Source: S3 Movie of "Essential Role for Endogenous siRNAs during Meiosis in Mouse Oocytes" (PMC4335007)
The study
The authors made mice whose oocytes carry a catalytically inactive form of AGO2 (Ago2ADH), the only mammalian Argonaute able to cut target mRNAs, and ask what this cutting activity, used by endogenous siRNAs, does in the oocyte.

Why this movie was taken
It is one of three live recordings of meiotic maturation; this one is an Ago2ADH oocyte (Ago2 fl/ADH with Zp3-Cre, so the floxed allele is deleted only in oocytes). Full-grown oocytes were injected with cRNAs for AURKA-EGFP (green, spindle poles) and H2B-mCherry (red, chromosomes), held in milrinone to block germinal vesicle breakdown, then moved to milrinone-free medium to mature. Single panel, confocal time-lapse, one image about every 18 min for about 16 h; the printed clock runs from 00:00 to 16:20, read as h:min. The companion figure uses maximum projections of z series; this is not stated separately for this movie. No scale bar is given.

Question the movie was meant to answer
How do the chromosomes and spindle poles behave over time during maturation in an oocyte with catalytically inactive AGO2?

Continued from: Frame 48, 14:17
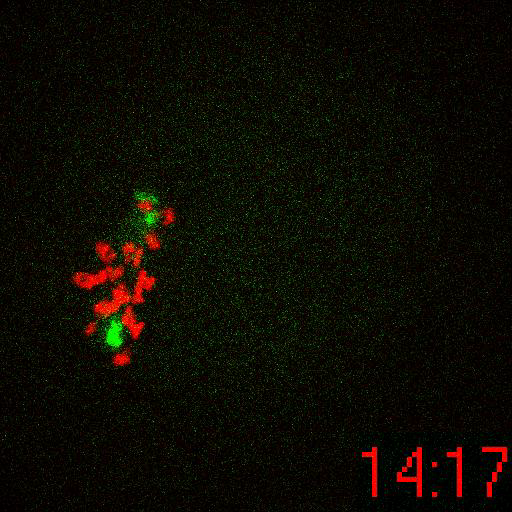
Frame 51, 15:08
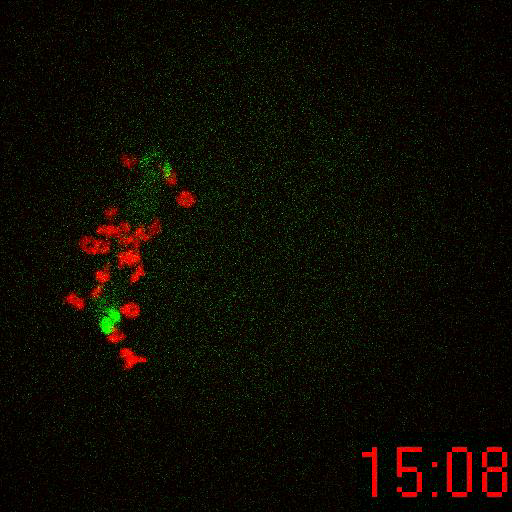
The oocyte has lengthened its spindle again and drawn more bivalents toward the poles, undoing the partial gathering of 14:17. Pole spacing grows by about a quarter, mostly by 14:35. KIF11 sliding could push the poles apart, but the earlier shortening and speed of this recovery also suit a spindle tipping in depth.

Redistribution among the poles argues against tilt alone. The bivalent between the broad pole and the central group appears to join the two stragglers there by 14:35, leaving a gap crossed only by AURKA-EGFP haze, probably kinase on spindle microtubules. At the other end, a bivalent from the inner side seems to pass outside the still-compact pole, and another lies farther to its side. Attachments dominated by one pole would produce both changes.

This is still not anaphase about fourteen hours after presumed envelope breakdown: a large, loose central group remains, and the roughly 20 visible bodies fit unseparated bivalents. The inward movement at 14:17 was therefore not lasting congression.

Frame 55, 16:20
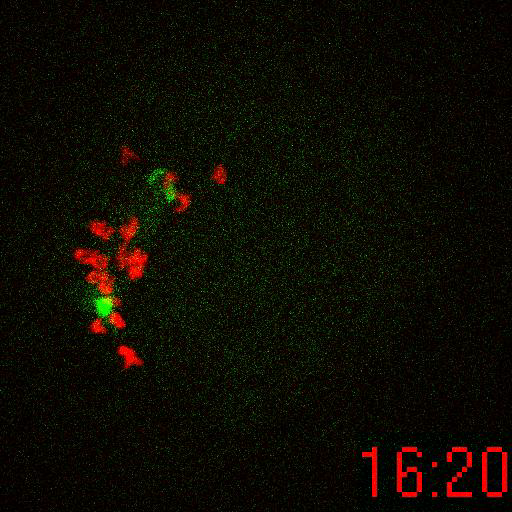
The oocyte ends the movie with a shrinking spindle and chromosomes left outside its poles, still without anaphase or a visible polar body about fifteen hours after presumed envelope breakdown. Pole spacing falls by nearly a fifth, mostly between 15:44 and 16:02. Tilt alone fits this less well than the changes I discussed at 15:08: the whole chromosome array stays about as long, and the outermost bivalents end up farther from their poles. Outward sliding may be failing, or microtubules may be shortening at the poles; the outliers may be weakly attached or detached.

Congression is still failing: one bivalent leaves the central group and reaches the broad pole by 16:02. The compact pole's two lobes merge, but bivalents crowd around it.

This oocyte can resume meiosis, build a bipolar spindle and bring it near the cortex, but does not sustain alignment. By this time the companion control, with the same injected AURKA, has divided and formed a second-meiosis plate, so the reporter alone is unlikely to be the cause. A second Ago2ADH oocyte also makes a long spindle beneath the cortex and reaches no orderly anaphase. Misregulated transcripts spared by AGO2 could explain this, but no transcript is reported here.

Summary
A full-grown mouse oocyte matures on stored mRNA: CDK1 restarts meiosis, acentriolar MTOCs are sorted into two poles, and bivalents must align before homologues separate. At 00:00 this Ago2ADH oocyte is in prophase I, with H2B-mCherry chromatin ringing the probable nucleolus and one dominant AURKA-EGFP focus. Chromosomes condense by 01:12, with envelope breakdown probably near 00:54. By 03:36 the bivalents are strung out over about three-quarters of the oocyte's diameter, twice the length in the control. From about 03:54 to 04:20 the large AURKA-EGFP body appears to fragment, cytoplasmic foci reach the opposite end, and a bipolar layout emerges. Bivalents congress, closing into a band by 06:08, but some remain at the poles (06:46). Between about 05:50 and 07:22 the spindle moves toward the cortex and comes to lie nearly parallel to it. The band keeps a similar thickness, with gaps, is flattest at 10:05, then loosens. One pole becomes compact from 09:47, apart from a probable depth-related haze around 11:00, while the other stays broad or split. From 11:17 the apparent spindle length fluctuates, partly through tilt, and more bivalents gather near or beyond the poles. By 16:20 no orderly anaphase or polar body has appeared.

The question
The movie answers this largely for one oocyte. Chromosomes condense, AURKA-EGFP foci form two poles, and most bivalents congress, but complete alignment is never reached. Polar bivalents are present at 06:46 and 10:23, and several lie beside or beyond the poles at 16:20. The poles start as scattered foci (03:54), lie about twice as far apart as in the control around 07:00, and become unequal: one compact, one broad (10:23, 16:20). The companion control (Ago2 fl/ADH), with the same reporters, keeps its bivalents between its poles and segregates them at 10:38; a second Ago2ADH oocyte repeats the long spindle, the stragglers and the failure to divide. This supports a genotype effect, in line with the spindle defects of Dicer and Ago2 loss (PMC13399003), but three oocytes do not give a frequency. The movie does not show which transcripts are responsible. Depth changes, the 18-minute interval and unlabelled microtubules and kinetochores also leave attachment and true spindle length uncertain.

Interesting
1. The first clear departure from control is an over-long array (03:18 to 03:36), before any expected anaphase. Excess HSET gives very long early spindles with scattered chromosomes and lasting misalignment (PMC5797964), so a sliding motor or its regulator could be among the spared targets. The elongation is fairly certain, the motor a guess; measuring HSET and KIF11 in mutants, and lowering them early, would test it.

2. The poles become unequal. The compact pole includes material from the large perinuclear MTOC, probably mixed with smaller foci; the broad one comes from small perinuclear and cytoplasmic foci. The control starts with three large bodies and makes two comparable poles. Confidence is moderate, because depth affects brightness; photoactivatable MTOC markers with pericentrin staining would test whether origin matters.

3. Alignment is gained and lost without homologue separation, and some bivalents end up outside the poles (16:20). They may be attached to one pole or detached, and could keep the checkpoint active. The loss of alignment is fairly certain, the mechanism a guess. Cold-stable microtubule and MAD2 staining, cyclin B1 reporters and an MPS1 inhibitor would test this.

